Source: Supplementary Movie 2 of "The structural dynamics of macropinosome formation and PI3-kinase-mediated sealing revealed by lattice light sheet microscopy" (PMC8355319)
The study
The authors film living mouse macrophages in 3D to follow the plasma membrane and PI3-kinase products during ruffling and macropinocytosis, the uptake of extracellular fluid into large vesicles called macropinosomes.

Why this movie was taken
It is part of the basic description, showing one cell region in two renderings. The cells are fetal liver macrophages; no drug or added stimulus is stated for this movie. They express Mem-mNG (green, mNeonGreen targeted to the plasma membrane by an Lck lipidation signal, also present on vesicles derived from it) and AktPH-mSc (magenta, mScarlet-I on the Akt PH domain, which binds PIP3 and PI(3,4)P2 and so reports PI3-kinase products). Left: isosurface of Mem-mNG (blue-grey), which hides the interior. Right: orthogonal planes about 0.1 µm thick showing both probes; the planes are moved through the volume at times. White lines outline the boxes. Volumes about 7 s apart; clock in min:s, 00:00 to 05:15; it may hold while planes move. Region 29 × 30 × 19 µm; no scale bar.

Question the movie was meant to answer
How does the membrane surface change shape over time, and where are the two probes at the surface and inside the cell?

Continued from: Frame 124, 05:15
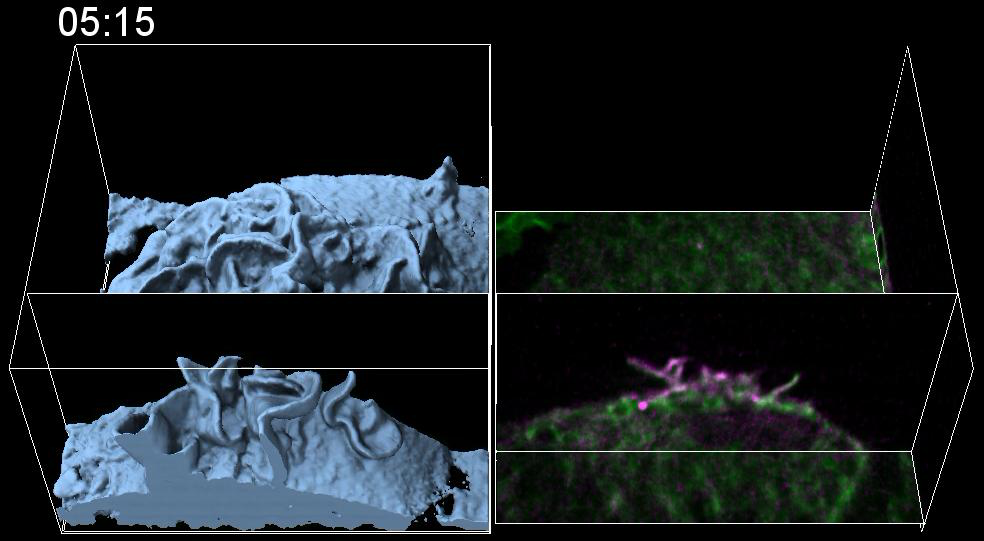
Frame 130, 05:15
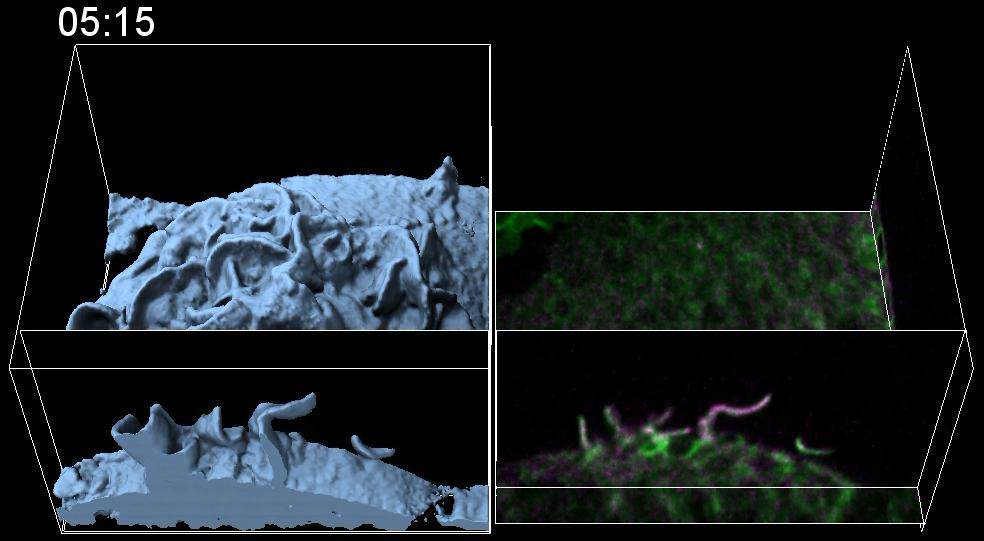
The macrophage is still held at one instant, so the shrinking crown flaps and the shoulder ruffle that breaks into a fragment are being cut away, not retracting. The sections now reach its near-flank ruffles, where the crown's forked cluster gives way to separate thin sheets. One sheet arches over open fluid to a free edge and carries AktPH along nearly its whole length, while the short upright sheets beside it and the shoulder ruffle carry proportionally more Mem-mNG. PI3-kinase products therefore differ between neighbouring sheets, perhaps because each is at a different stage of its signalling cycle. An overhanging sheet like this could later fold down and trap fluid, but nothing here is sealed.

The AktPH-rich spot beneath the crown vanishes within a few sections, which favours a small compartment over the foot of a long fold. A bright Mem-mNG spot, then a cluster of Mem-mNG rings with little AktPH, lies just beneath the ruffles, probably vesicles past their PI3-kinase phase, though some could be folded pockets.

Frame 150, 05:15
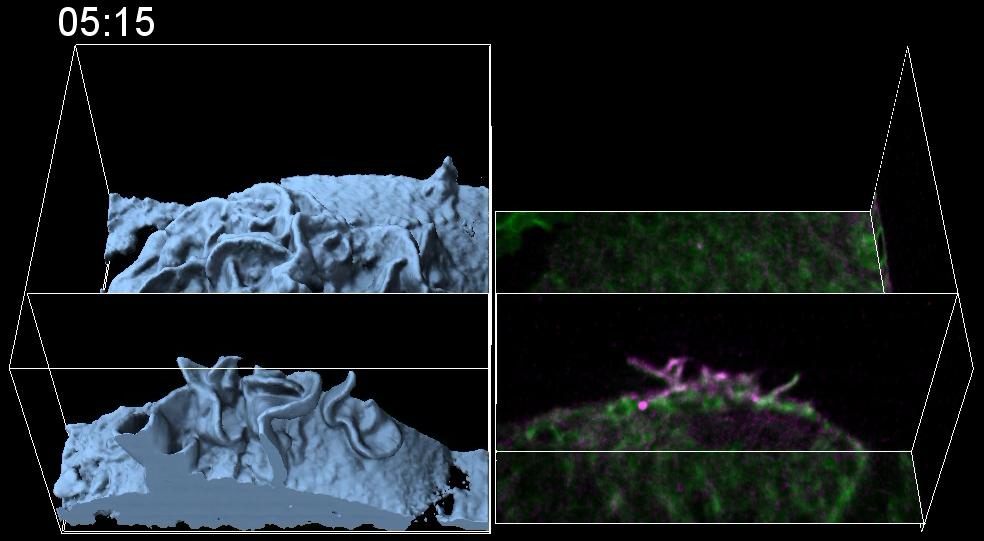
The macrophage is still held at one instant: the plane reaches the near edge of the volume and returns, so sheets that shrink and reappear are being cut, not retracting and regrowing. The sections show that its near-flank ruffles are continuous walls of membrane. The overhanging sheet becomes a short upright blade at the edge, then arches over and joins a winding ribbon toward the crown, with AktPH along most of its height. PI3-kinase products therefore extend along the wall as well as up it.

Some short upright sheets I treated as separate are probably opposite walls of one open cup: they meet at their base in a U, and the surface shows a hollow there. Both walls carry more Mem-mNG relative to AktPH than the blade, so cup shape alone does not set the lipid signal.

Below the crown, the compact AktPH-rich spot reappears in a different section from the bright Mem-mNG spot, which suggests two distinct compartments, perhaps at different stages of maturation.

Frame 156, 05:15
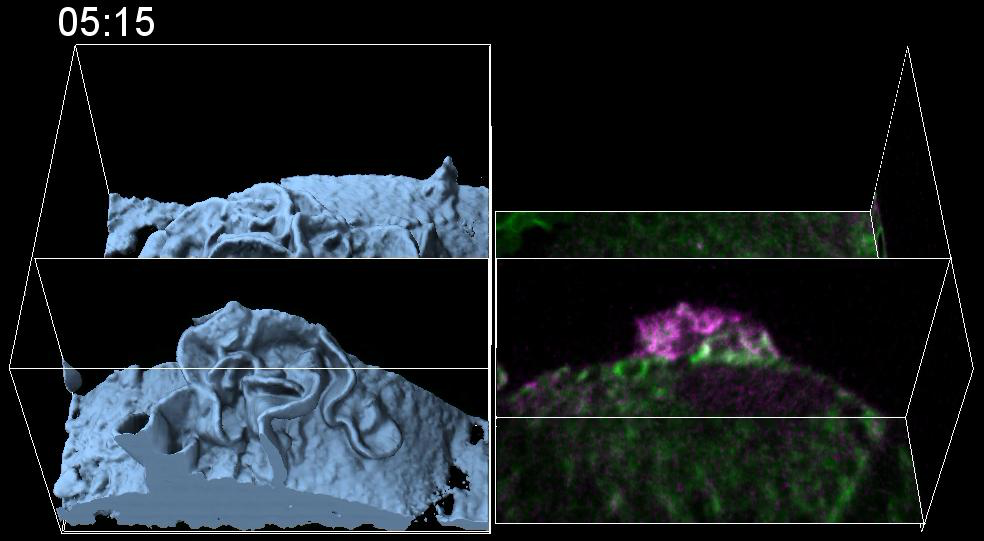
The macrophage is still held at one instant: the crown wall seems to grow only because the plane is moving back through it. The returning sections show that much of the crown is one continuous cup wall. A rounded lobe appears on one side, then a back wall extends from it to the winding ridge on the other, enclosing inner folds beneath an open mouth. That ridge, which I treated as a separate sheet, is therefore probably the cup's far side. Joined ruffles like this could later close over a large fluid volume, but nothing here is sealed.

PI3-kinase products remain uneven along this joined wall. The forked sheets broaden into a mottled AktPH-rich patch on the lobe side, while the other side and the base carry proportionally more Mem-mNG. A grazing cut should raise both probes, so geometry alone does not explain the difference; local lipid turnover probably does, although cytosolic AktPH inside the fold may contribute.

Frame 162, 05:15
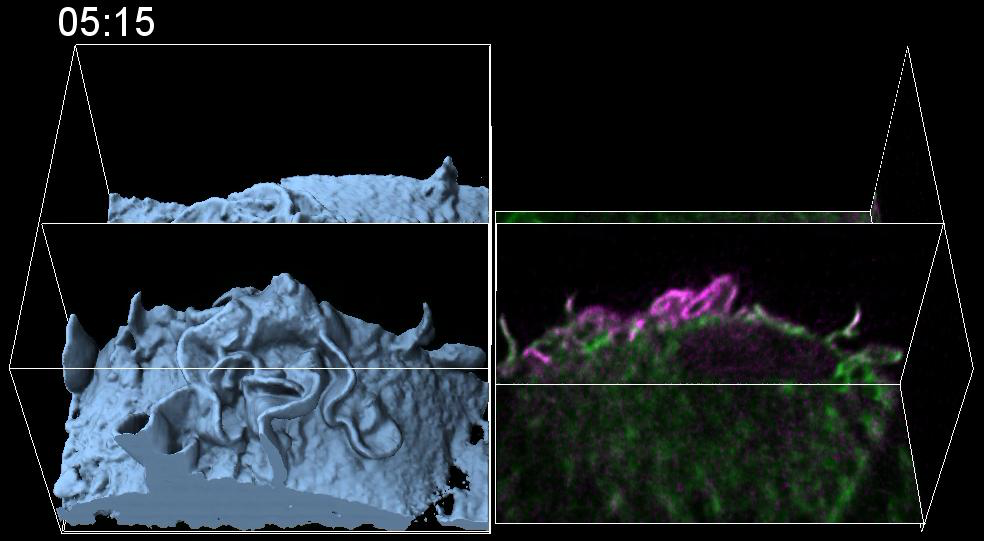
The macrophage is still held at one instant, so the ruffles that appear on both shoulders are being uncovered by the plane, not growing. The returning sections show that its crown cup is backed by further hollow folds. The mottled AktPH-rich patch opens into an arch around dark spaces, then resolves into two slanted loops above the cell body, while the surface gains a peak and a curved rim behind the cup wall. The loops' dark interiors suggest fluid trapped between sheets, although broad folds containing cytoplasm could look similar, and sealing is unproven.

On the flank, the small AktPH-rich ring returns and then becomes a short bar. These are the earlier sections in reverse, so they agree with a compact candidate macropinosome but add no independent evidence for it. The opposite shoulder's upright ruffle carries more Mem-mNG relative to AktPH, with Mem-mNG-rich rings beneath it, probably vesicles or folded pockets. PI3-kinase products are thus enriched in particular folds, not in every protrusion.

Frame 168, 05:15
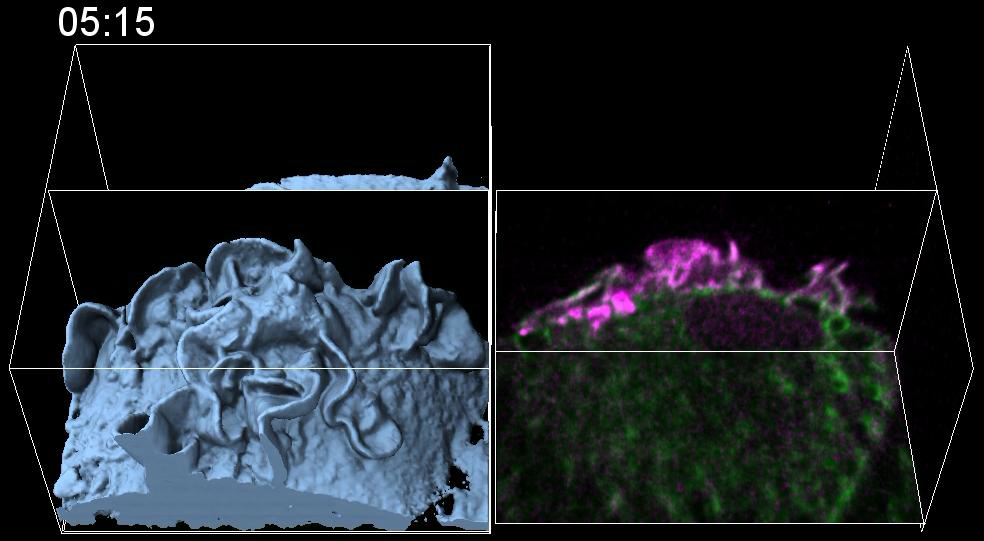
The macrophage is still held at one instant, so the new walls are being uncovered by the plane, not growing. The sections show that its crown carries a second bowl-like fold behind the first cup. The two slanted loops break into a low cluster, then a broad AktPH-rich patch appears where the surface gains a curved, hollow wall, as expected from a grazing cut through it. PI3-kinase products therefore span neighbouring cups, probably within one signalling domain.

On the flank, the paired AktPH-rich rings return with dark lumens, then become compact patches beneath a sheet richer in Mem-mNG. This repeats the earlier sections, so it confirms their rounded shape but adds no evidence of sealing.

On the opposite shoulder, two separate spikes widen into upright sheets joined near their base. They gain AktPH in these sections, so my description of them as Mem-mNG-rich holds only for part of their length. The rounded Mem-mNG vesicle below still carries little AktPH.

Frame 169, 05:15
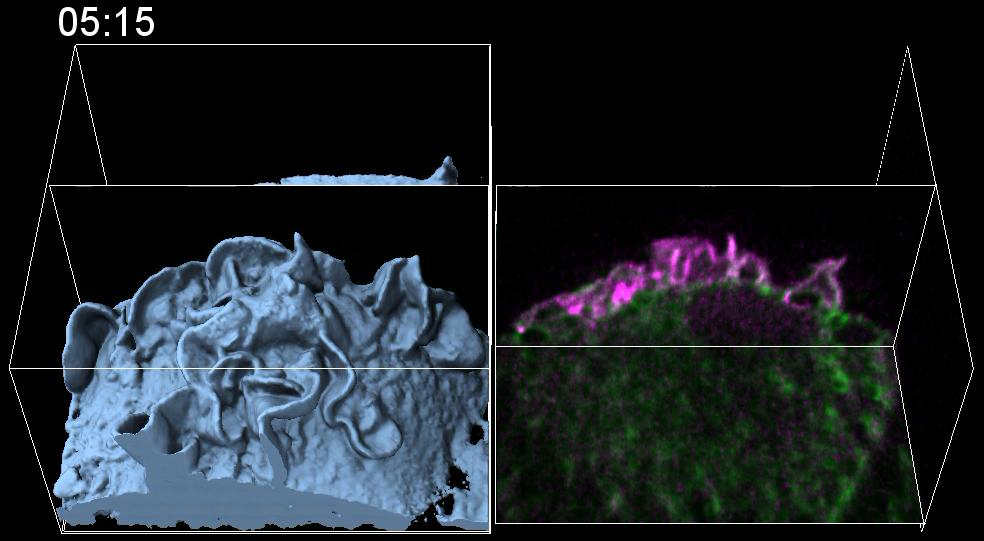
The macrophage is still held at one instant, so the gap filling between the shoulder peaks is membrane uncovered by the plane, not growth. The sections show that the two shoulder sheets are walls of one hollow fold: they join into an AktPH-lined loop around a dark space, and the surface shows membrane bridging their tips. This is probably a cup or curled sheet, with sealing unproven.

At the crown, the broad AktPH-rich patch resolves into close-set, upright strands under a shared roof. It is therefore largely a folded wall with inner partitions, and its PI3-kinase products line many sheets.

On the flank, the overlying sheet comes down to meet the AktPH-rich patches, with little gap left between them. Some of these patches may therefore be folds at the sheet's base rather than nascent macropinosomes. That caution applies less to the paired rings a few sections away, whose lumens were outlined before their AktPH rose. Nearby, a dark-centred Mem-mNG compartment has little AktPH except for a bright spot at its edge, which may be a contacting fold.

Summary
This macrophage repeatedly folds its dorsal plasma membrane into ruffles and cups, then flattens it again, while PI3-kinase products rise and fall in the same restricted domain. At 00:00, AktPH is concentrated on a dense ridge network at the summit. By 01:03 the summit is mostly smooth and marked mainly by Mem-mNG. AktPH-rich folds return to the crown from about 01:38, fill it by 02:27 and leave it by 03:44; the cleared zone then widens until 04:33. AktPH lines that membrane while it is still low, at 04:40–04:47, and tall ruffles follow by 05:01–05:15. This suggests an excitable system, probably coupling lipid signalling to actin assembly, although actin was not imaged.

Fine ridges also give way to fewer, broader sheets and open cups, many of which collapse without visible sealing. Small compartments do form beneath the folds: a ring at 00:42–01:03, an AktPH-rich pocket that closes in outline at 02:41, and two rings about 1.5 µm across from 04:54, on which AktPH rises while Mem-mNG stays level. At 05:15 the clock holds while the planes move, revealing hollow AktPH-rich folds over cell-body membrane with little AktPH, and deeper Mem-mNG vesicles, probably from earlier uptake.

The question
The movie answers this largely. Surface change is clear: ridges, flaps and cups rise, bend, join and flatten within tens of seconds (00:00–05:15). Probe location is also fairly clear. Mem-mNG marks smooth membrane, ruffles and internal vesicles, whereas AktPH is concentrated in particular folds and some small compartments (00:00, 04:47 and the sections at 05:15). Larger vesicles carry little AktPH; one on the shoulder stays that way from 00:00 to about 04:47.

Macropinosome formation is probable but not fully resolved. The study lists closures at 02:41 and 05:15, which fit the pocket and the paired rings, but no neck is seen to seal, and other AktPH-rich patches on the flank may be folds. During the timed part, the probes were followed in only a few planes; the sectioning covers one instant, passed back and forth through the same sections.

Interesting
1. AktPH roughly doubles on the paired rings between 04:54 and 05:15, after their dark centres are outlined. This fits PI3-kinase products building on a macropinosome at or after closure, as in the study's Supplementary Movie 3, where new AktPH-rich vesicles later keep only Mem-mNG. I am fairly confident in the rise and less sure that closure came first. A fluid dye washed out at intervals, imaged with AktPH, would test it.

2. At the crown, AktPH relative to Mem-mNG is near its plateau at 04:47, when fold height is under half its final value. PI3-kinase products may prime protrusion, but the two start to rise together and other work finds ruffling can persist under PI3-kinase inhibition (PMC4179697). I am moderately confident in the order and unsure of the cause. The study's inhibitor movie shows large ruffles and AktPH signal shrinking, but not the order within a wave; AktPH with an actin probe in full volumes would help.

3. The crown clears twice, with its re-ignitions about three minutes apart (about 01:38 and 04:40), which could reflect a refractory period set by lipid phosphatases or actin regulators. With two cycles in one cell, confidence is low. Longer recordings, kymographs and phosphatase perturbation (PTEN, SHIP1) would test it.

4. Joined or neighbouring walls differ in AktPH relative to Mem-mNG at 05:15, so lipid turnover may be local or diffusion restricted. I am fairly confident in the difference but not in its cause, since cytosolic probe or section angle may contribute. Surface ratio maps with a cytosolic mScarlet-I control, plus photobleaching of single walls, would help separate these.

